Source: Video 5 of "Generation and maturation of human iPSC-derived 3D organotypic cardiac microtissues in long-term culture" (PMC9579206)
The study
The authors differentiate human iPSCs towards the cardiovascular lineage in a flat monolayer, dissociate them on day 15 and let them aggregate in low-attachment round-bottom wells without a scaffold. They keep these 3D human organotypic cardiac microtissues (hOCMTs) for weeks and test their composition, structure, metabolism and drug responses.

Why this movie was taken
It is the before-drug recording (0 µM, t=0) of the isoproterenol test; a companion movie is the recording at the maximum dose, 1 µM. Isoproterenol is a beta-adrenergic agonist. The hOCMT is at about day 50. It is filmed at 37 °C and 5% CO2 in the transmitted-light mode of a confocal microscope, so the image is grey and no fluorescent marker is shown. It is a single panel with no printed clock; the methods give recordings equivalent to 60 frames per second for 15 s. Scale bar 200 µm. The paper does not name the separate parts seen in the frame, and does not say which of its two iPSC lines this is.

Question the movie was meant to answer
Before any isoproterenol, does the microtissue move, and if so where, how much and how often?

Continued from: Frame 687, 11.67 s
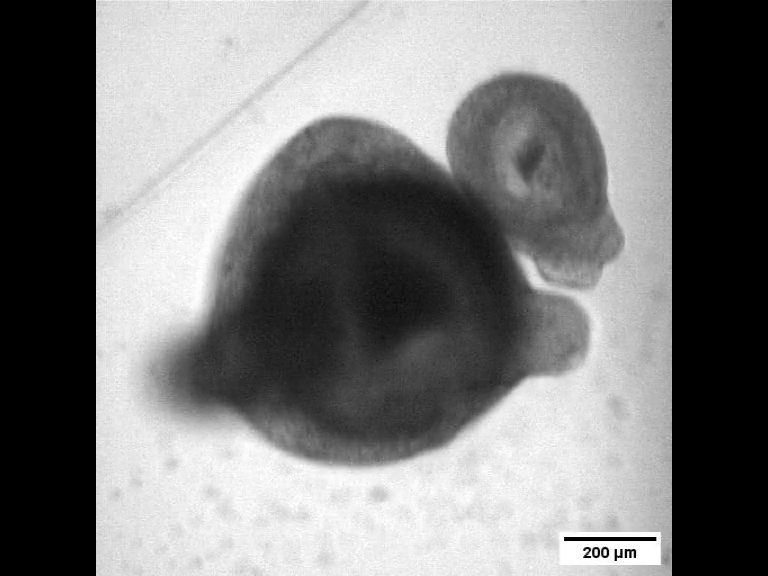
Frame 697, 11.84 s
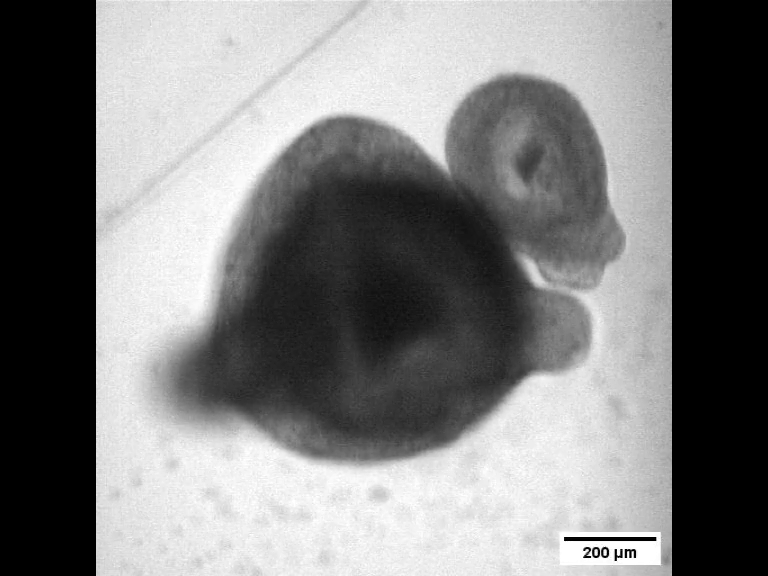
The sixth beat reaches the hOCMT's far flank, so every lobe beat so far has been followed by one flank beat, with none missed. The flank starts in at about 11.72 s and is nearly 10 µm in by 11.84 s, while the out-of-focus projection draws in by about 15 µm. The middle of the lower margin rises by about 6 µm and the margin beside the lobe bulges out by about 10 µm. The lobe tip reaches its full pull of about 17 µm and then moves out by some 11 µm, as in earlier beats, through early relaxation together with carriage of its base by the main body.

The flank again follows about 0.1 s after the lobe is pulled in. One-to-one following with a stable delay suggests slow but reliable activation, probably through gap-junction-coupled cardiomyocytes; two unlinked pacemakers would be expected to drift apart. Pull-triggered activation remains possible, because no voltage or calcium is recorded.

Flank beats still average about 2.3 s apart, near 26 per minute. The smaller body shifts by up to 7 µm as one piece, consistent with dragging.

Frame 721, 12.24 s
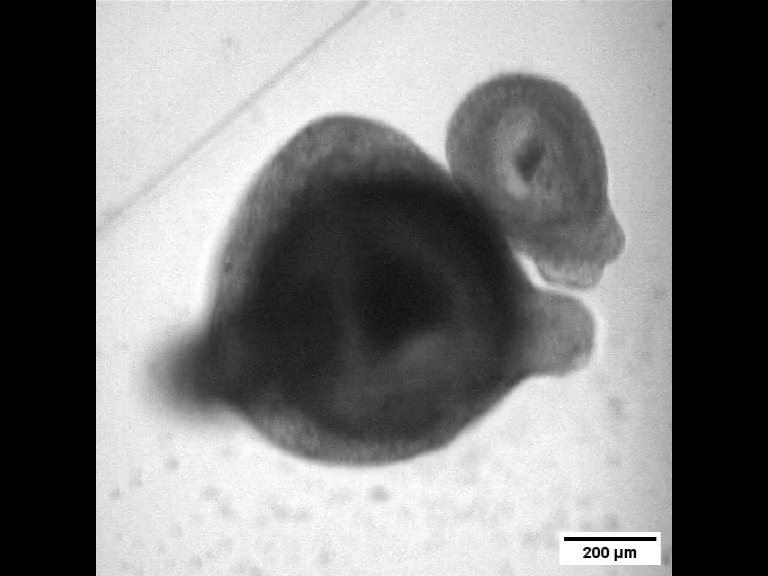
The hOCMT relaxes from its sixth beat, and the far side again recovers after the lobe. The flank and out-of-focus projection stay drawn in until about 11.90-11.97 s, then move outward by roughly 10 µm, mainly by 12.04-12.11 s, and change little afterwards. The lower margin drops by several micrometres over the same time. The lobe tip gains a few more micrometres outward and does not turn back inward as the flank recovers, so its own relaxation still explains it better than carriage alone.

The flank's recovery timing again fits cardiomyocytes clearing calcium and releasing cross-bridges, helped by elastic recoil. Nothing suggests slowed relaxation or residual shortening building up over six beats. Movement fills only about a quarter of each cycle, so the undrugged tissue probably has room to beat faster before contractions would begin to merge.

The smaller body shifts only slightly, giving no clear evidence of its own beat.

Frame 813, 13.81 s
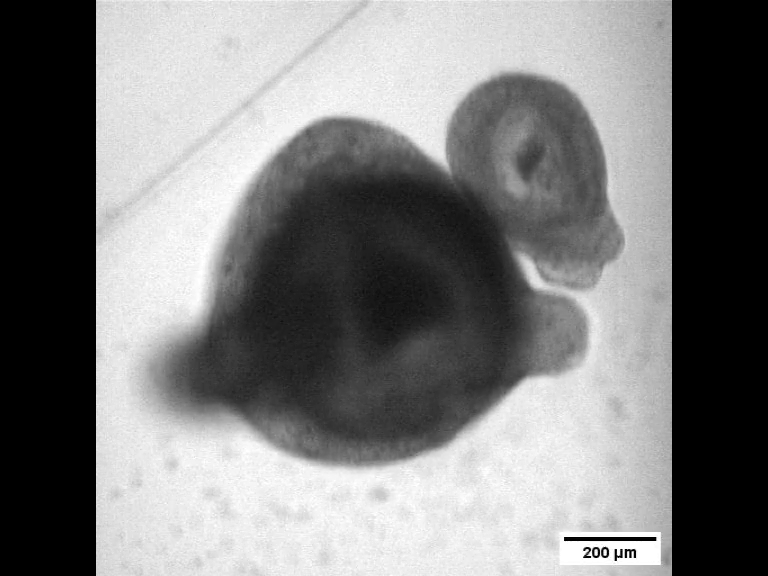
The hOCMT rests for at least 1.3 s and then starts a seventh beat, again at the short lobe. Lobe, flank and out-of-focus projection hold their relaxed positions through 13.55 s. By 13.81 s the lobe tip has drawn in by roughly 14 µm, close to a full pull, while the flank has not moved. The upper margin dips by about 4 µm, and the projection again swings about 6 µm toward the lower margin and some 4 µm outward, so active shortening or passive pull already reaches the main body before the flank contracts.

Seven lobe pulls span about 13.6 s, giving a mean interval of 2.27 s, or 26-27 beats per minute. Single intervals range only from about 2.1 to 2.4 s, the latest being the shortest. This regularity without drug fits a single dominant pacemaker, with cardiomyocytes probably depolarising slowly to threshold during each pause; its exact site remains unknown.

The smaller body shows no beat during the pause and shifts only by 1-2 µm as the lobe starts to pull, still consistent with dragging.

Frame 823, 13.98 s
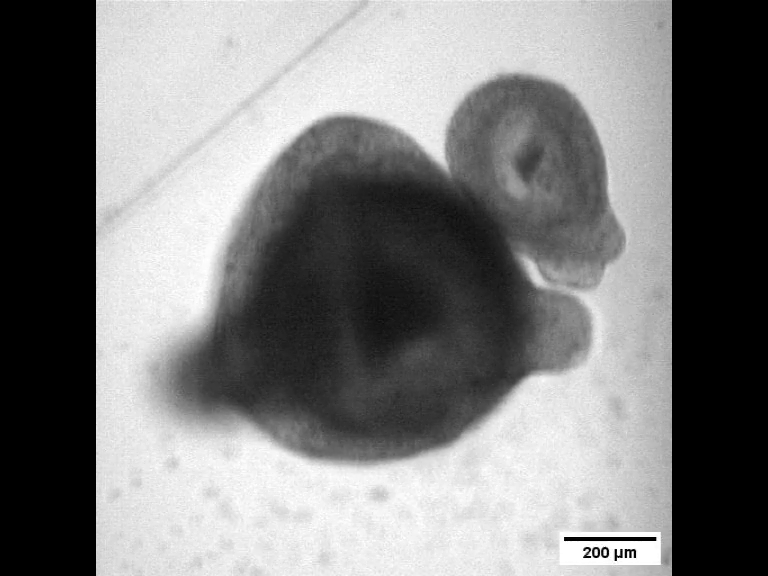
The seventh beat now reaches the hOCMT's far flank, so all seven lobe beats have been followed by a flank beat. The lobe tip reaches about 17 µm and stays near it until about 13.86 s, then moves out by about 11 µm. Meanwhile the flank, which hardly moves at first, comes in by nearly 10 µm, with most of the shift after about 13.86 s, and the projection draws in by about 15 µm. Flank beats remain about 2.3 s apart, near 26 per minute, as expected if activation reaches this side through a stable delay, probably via coupled cardiomyocytes.

The middle of the lower margin rises by about 6 µm while the margin beside the lobe bulges out by about 10 µm, and the pale patch within the core shifts by some 15 µm toward the lower margin, so deep tissue moves at least as far as the edges. The flank's travel is only about 1-2% of the main body's width, whereas the lobe shortened by roughly a tenth of its own length. Sarcomeres could shorten more than the main outline shows, because staggered contraction, stretch of neighbouring tissue and any passive core would all reduce it.

The smaller body shifts by up to 7 µm as one piece, still consistent with dragging.

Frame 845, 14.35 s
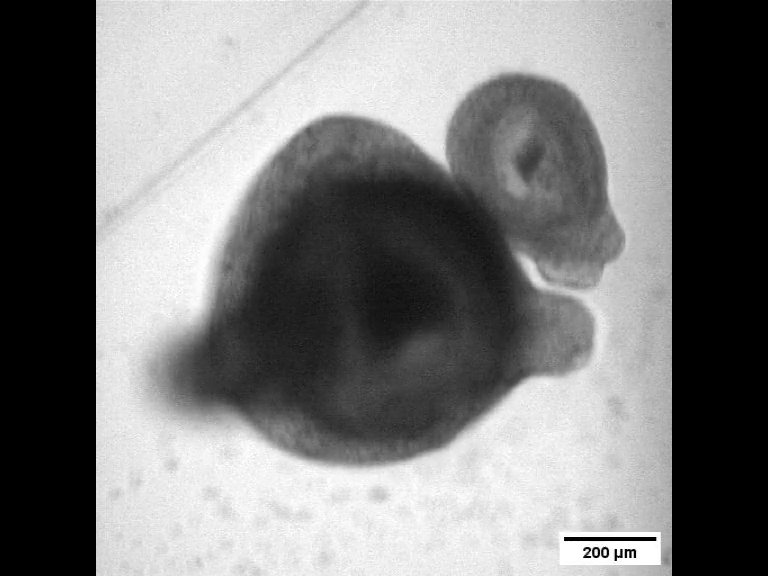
The hOCMT relaxes from its seventh beat, with the far side again recovering late. The flank and out-of-focus projection stay drawn in until about 14.10 s, move outward by roughly 10-15 µm mainly by 14.23 s, and then slow to a small drift. The middle of the lower margin drops by about 6-7 µm, and the bulge beside the lobe subsides. The lobe tip gains several more micrometres outward and stays there while its base slides back with the main body, so the lobe regains length, probably as cardiomyocytes clear calcium, cross-bridges release and the tissue recoils.

Seven near-full recoveries without accumulating shortening define the undrugged state: about 26-27 beats per minute, a lobe pull of about 17 µm, a flank movement of about 10 µm, and lobe-first activation with a stable delay of just under 0.1 s. At this rhythm the next beat would fall near 16 s, after the end of the recording. Isoproterenol effects on rate or relaxation can be judged against this baseline, although outline motion does not measure force.

The smaller body lags, still 2-3 µm from rest, with no beat of its own.

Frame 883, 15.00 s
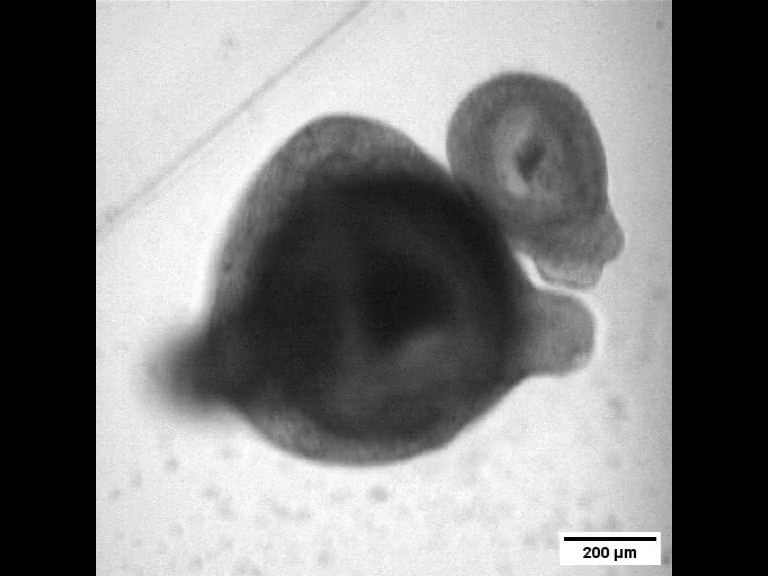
The hOCMT stays relaxed from 14.35 s to the end of the recording, and no eighth beat begins. This is expected, because at a mean interval of about 2.27 s the next lobe pull would fall near 16 s. The lobe holds its position, while the flank, the out-of-focus projection and the bulge beside the lobe creep back by the last 1-3 µm. Fast relaxation is therefore followed by a small, slow tail, probably viscoelastic recoil of the tissue, though slow calcium decay could add to it. There is no visible extra beat. During such a pause, cardiomyocytes in or near the lobe are probably depolarising slowly towards threshold, which transmitted light cannot show.

Before isoproterenol, then, the tissue beats seven times in 15 s, regularly and lobe first, with rests that fill most of each cycle. Whether the lag to the flank is electrical conduction or partly mechanical remains open. The smaller body also only drifts back by about 2 µm, so it never shows a beat independent of the main body.

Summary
The hOCMT beats on its own without isoproterenol. In each cycle the short lobe draws in first, the upper margin dips and the out-of-focus projection swings sideways within about 0.03 s, and the far flank follows just under 0.1 s after the lobe. The tissue then relaxes, lobe before flank. Seven such beats occur: the lobe is half drawn in at about 0.19, 2.40, 4.72, 6.98, 9.31, 11.66 and 13.79 s, and each pull is followed by one flank contraction. The main movement lasts roughly 0.5-0.6 s, followed by a slow return of a few micrometres and a rest at nearly the same outline, as at 2.96, 7.52 and 15.00 s.

The speed and repetition fit cardiomyocytes shortening after calcium release and relaxing as calcium is cleared, with elastic recoil helping. In other iPSC-cardiomyocyte preparations, spontaneous depolarisation starts the beat and gap junctions spread it. The fixed order and one-to-one following suggest a single pacemaker in or near the lobe and linked, delayed activation, but neither voltage nor calcium is recorded. The smaller body moves about 7 µm with each beat, almost as a rigid piece.

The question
Yes, the microtissue moves before drug. The lobe tip moves most, about 17 µm, roughly a tenth of the lobe's length. The far flank comes in about 10 µm and the projection about 15 µm. The middle of the lower margin rises some 7 µm while the stretch beside the lobe bulges out about 10 µm, and core features shift by about 15 µm. It beats seven times in 15 s, with a mean interval of 2.27 s (2.1-2.4 s), or 26-27 beats per minute. The answer is clear for presence, rate and order: compare rest at 7.52 or 15.00 s with the contracted flank at 11.84 s, and see the lobe-first starts at 2.41 and 9.32 s. It is only partial for extent, because outline motion is not force, part of it is the main body shifting toward the lobe, and depth is unseen. In the companion 1 µM recording, what looks like the same microtissue, turned, beats 13 times in 15 s, with intervals mostly near 1.1 s and two of about 1.6 s.

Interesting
First, activation of the flank seems slow. A lag of just under 0.1 s over about 0.8 mm would imply roughly 1 cm/s, well below the 16 cm/s reported for one set of stem-cell cardiomyocyte cultures [PMC10813327]. This could mean poor coupling, a winding path or delay at the lobe's base, but motion onset is not activation, since other margins move almost with the lobe. I am confident of the lag, but not of its cause. Voltage or calcium mapping, connexin-43 staining and severing the lobe would test it.

Second, the projection swings toward the lower margin and slightly outward at the start of every beat, before it draws in, while the flank stays still. Early muscle may be pushing or stretching late muscle, wasting work as in dyssynchronous hearts. The movement is clear, but its meaning is uncertain, since the projection's own lower side may contract early. Strain mapping, and pacing from the flank to reverse the order, would test it.

Third, the smaller body never beats independently. It starts moving about 0.03 s after the lobe, changes shape by well under 1%, turns by about 1° and drifts back over a second. It may be non-muscle, weakly contractile or paced by the main body. I am fairly sure it has no separate rhythm, but unsure of its composition. Troponin staining, local calcium imaging and separating the two bodies would distinguish these.

